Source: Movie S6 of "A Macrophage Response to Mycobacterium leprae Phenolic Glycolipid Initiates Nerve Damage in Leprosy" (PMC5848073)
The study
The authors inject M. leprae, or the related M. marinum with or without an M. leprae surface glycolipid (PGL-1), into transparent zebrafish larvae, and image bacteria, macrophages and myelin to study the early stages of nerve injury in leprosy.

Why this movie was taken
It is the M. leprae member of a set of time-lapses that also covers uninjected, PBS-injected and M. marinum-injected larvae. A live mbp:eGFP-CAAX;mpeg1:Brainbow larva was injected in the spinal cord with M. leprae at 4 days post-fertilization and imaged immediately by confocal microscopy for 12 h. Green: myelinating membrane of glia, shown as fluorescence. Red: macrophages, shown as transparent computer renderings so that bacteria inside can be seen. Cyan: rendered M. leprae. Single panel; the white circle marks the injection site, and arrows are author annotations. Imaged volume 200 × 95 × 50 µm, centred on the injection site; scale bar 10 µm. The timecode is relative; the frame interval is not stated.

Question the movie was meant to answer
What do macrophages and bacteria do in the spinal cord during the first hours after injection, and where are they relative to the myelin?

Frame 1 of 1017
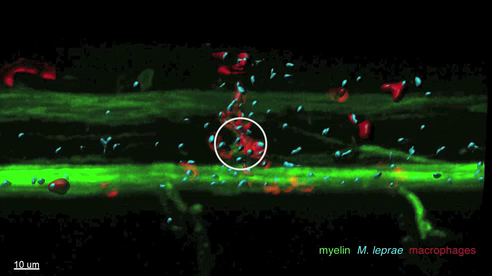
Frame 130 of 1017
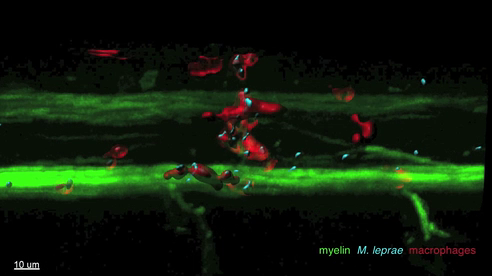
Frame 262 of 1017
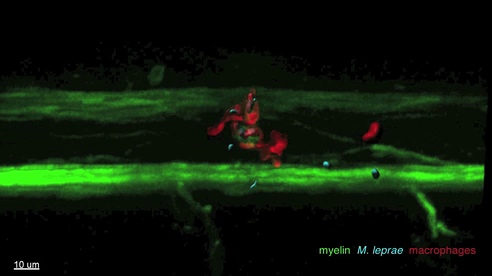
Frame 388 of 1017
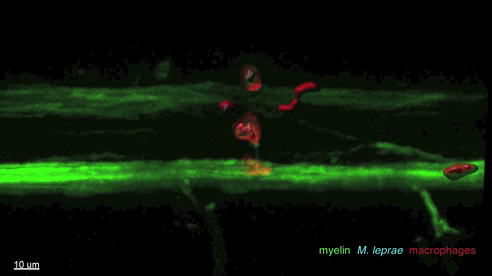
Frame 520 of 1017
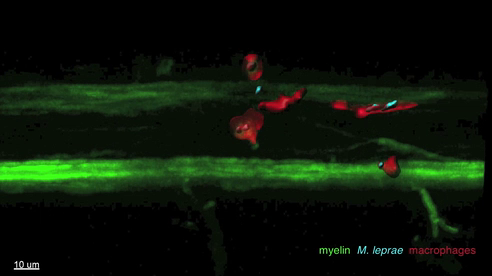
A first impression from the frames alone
A dorsal myelin gap opens over hours beside infected macrophages that stay. Seen: the dorsal tract crosses the column at frame 1, is dim there by about frame 388, and is interrupted by about frame 778, while both flanks keep signal. The patch stays dim after overlying cells move off, so shading does not explain it. General fading is also visible, so the evidence is local loss relative to the flanks. Inference: delayed needle-induced degeneration, macrophage-driven loss, or both. The slow onset is what makes it interesting, because a clean mechanical cut should show as a gap at once.

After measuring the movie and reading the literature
A nerve-tract gap opens slowly at the injection
In one of one fish larvae filmed after injection of leprosy bacteria, the fluorescent myelin of the upper spinal tract was nearly continuous beside the needle site at first and then faded locally over hours into a gap roughly 15 micrometres wide, but this single movie cannot say whether the needle, the macrophages or a shift of the tissue caused it.

What cannot be tested comes first. There is one M. leprae movie, one PBS movie, no axon marker, no depth data and no macrophage-depleted movie, so the cause of this gap is untested.

What is seen, in 1 of 1 M. leprae movies, is a slow local loss of myelin signal at the injection site. After local drift correction and masking of rendered cells, columns beside the needle track begin about as bright as the right-hand tract (25-34 against 33-38 grey levels). By mid-movie they hold 0.43-0.52 of their start, against 0.75-0.81 in that flank; at the end, 0.07-0.16 against 0.32-0.36. Early raw profiles are continuous where visible, and the patch stays dim with no cell over it. This supports the first reader's slow onset. The centre of the needle column was hidden at first; when about half exposed it read 24-30, so an early partial injury there is possible.

Several measurements weaken the case. Fading is uneven, with other stretches at 0.63-0.69 by mid-movie. The dim right end of the tract falls to 0.08 with no needle there. A coarser method gives a smaller contrast, 0.14-0.32 against about 0.45. The PBS larva's lowest dorsal bin also lies at its injection site (0.30 against 0.37-0.51 nearby), although its tract stays visible. A gap of this depth appears in 0 of 4 other movies that could be judged; the M. marinum:PGL-1 site is hidden by macrophages.

The PBS dip argues against requiring infection. A published series with the same reporter, age and injection, however, saw minimal or no change after PBS over 16 hours and sheath changes within hours of lysolecithin, so needle damage does not usually look like this. That study also saw phagocytes push sheaths aside.

My best reading is delayed loss or retraction of injured myelin membrane at the needle track (about 55%). Movement or displacement of the tract out of view is about 25%, early damage by infected macrophages about 15%, display effects about 5%. Raw stacks with an axon marker, in several PBS and macrophage-depleted larvae, would decide.

The source paper's stills of this movie stop early and are captioned as intact sheaths. It reports macrophage-dependent damage at about two days as protrusions and fewer myelinated axons, and protrusions by 10 hours with M. marinum:PGL-1. I did not find this gap in the passages and figures opened. It is a single unreported case of a known kind, focal myelin loss at an injected site.

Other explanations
1) Geometry: the tract dips, spreads or is displaced out of the imaged depth. For: the larva drifts steadily; the tract also vanishes at the right edge; phagocytes are reported to displace mbp sheaths (PMC8173112). Against: both flanks stay in view at the same rows. Needs z data, which the rendered movie lacks. About 25%.
2) Infected macrophages damage or strip myelin early. For: cells linger at the column, whereas in PBS they leave; M. marinum has no comparable gap. Against: a small PBS dip at its site; bacteria in the late resident cells are not clearly resolvable; motile cells cross elsewhere without leaving gaps; the paper dates demyelination to about 2 days and describes protrusions, none evident here. Needs replicate PBS and macrophage-depleted larvae, which cannot be tested here. About 15%.
3) Bleaching, floor clipping or render shading alone. For: strong global fading, clipping, uneven fading, edge loss. Against: an equally bright flank keeps 0.32-0.36 against 0.07-0.16, and the divergence is present by mid-movie. About 5%.

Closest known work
PMC8173112 (passages opened) is nearest: 4 dpf mbp:egfp-CAAX larvae, spinal injection, time-lapse; lysolecithin changes myelin membrane near the lesion within hours, PBS gives minimal or no change over 16 h, phagocytes displace sheaths. Different agent, no bacteria.
PMC5848073 (source, opened): macrophage-associated myelin damage later and in another form.
PMC12959408 (abstract only): sheaths persist for weeks after axon degeneration; different system, argues against rapid loss from axon cutting alone.
PMC4295166 (abstract only): zebrafish demyelination model.
Left as new: only the timing and place of one gap in one M. leprae-injected larva.

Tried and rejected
Fixed-position windows mixed material because of drift, replaced by locally drift-corrected windows. The sliding-band profile fails under dense macrophages (spikes at x 220-240 and in mmc9). Overlay shading rejected because the patch is dim when uncovered. A clean immediate cut is rejected for the columns beside the needle, not proven for its hidden centre. Bleaching or clipping alone judged unlikely from matched flanks; no clipping model was fitted. The ventral tract dims broadly, has no discrete gap and starts saturated, so was not used.

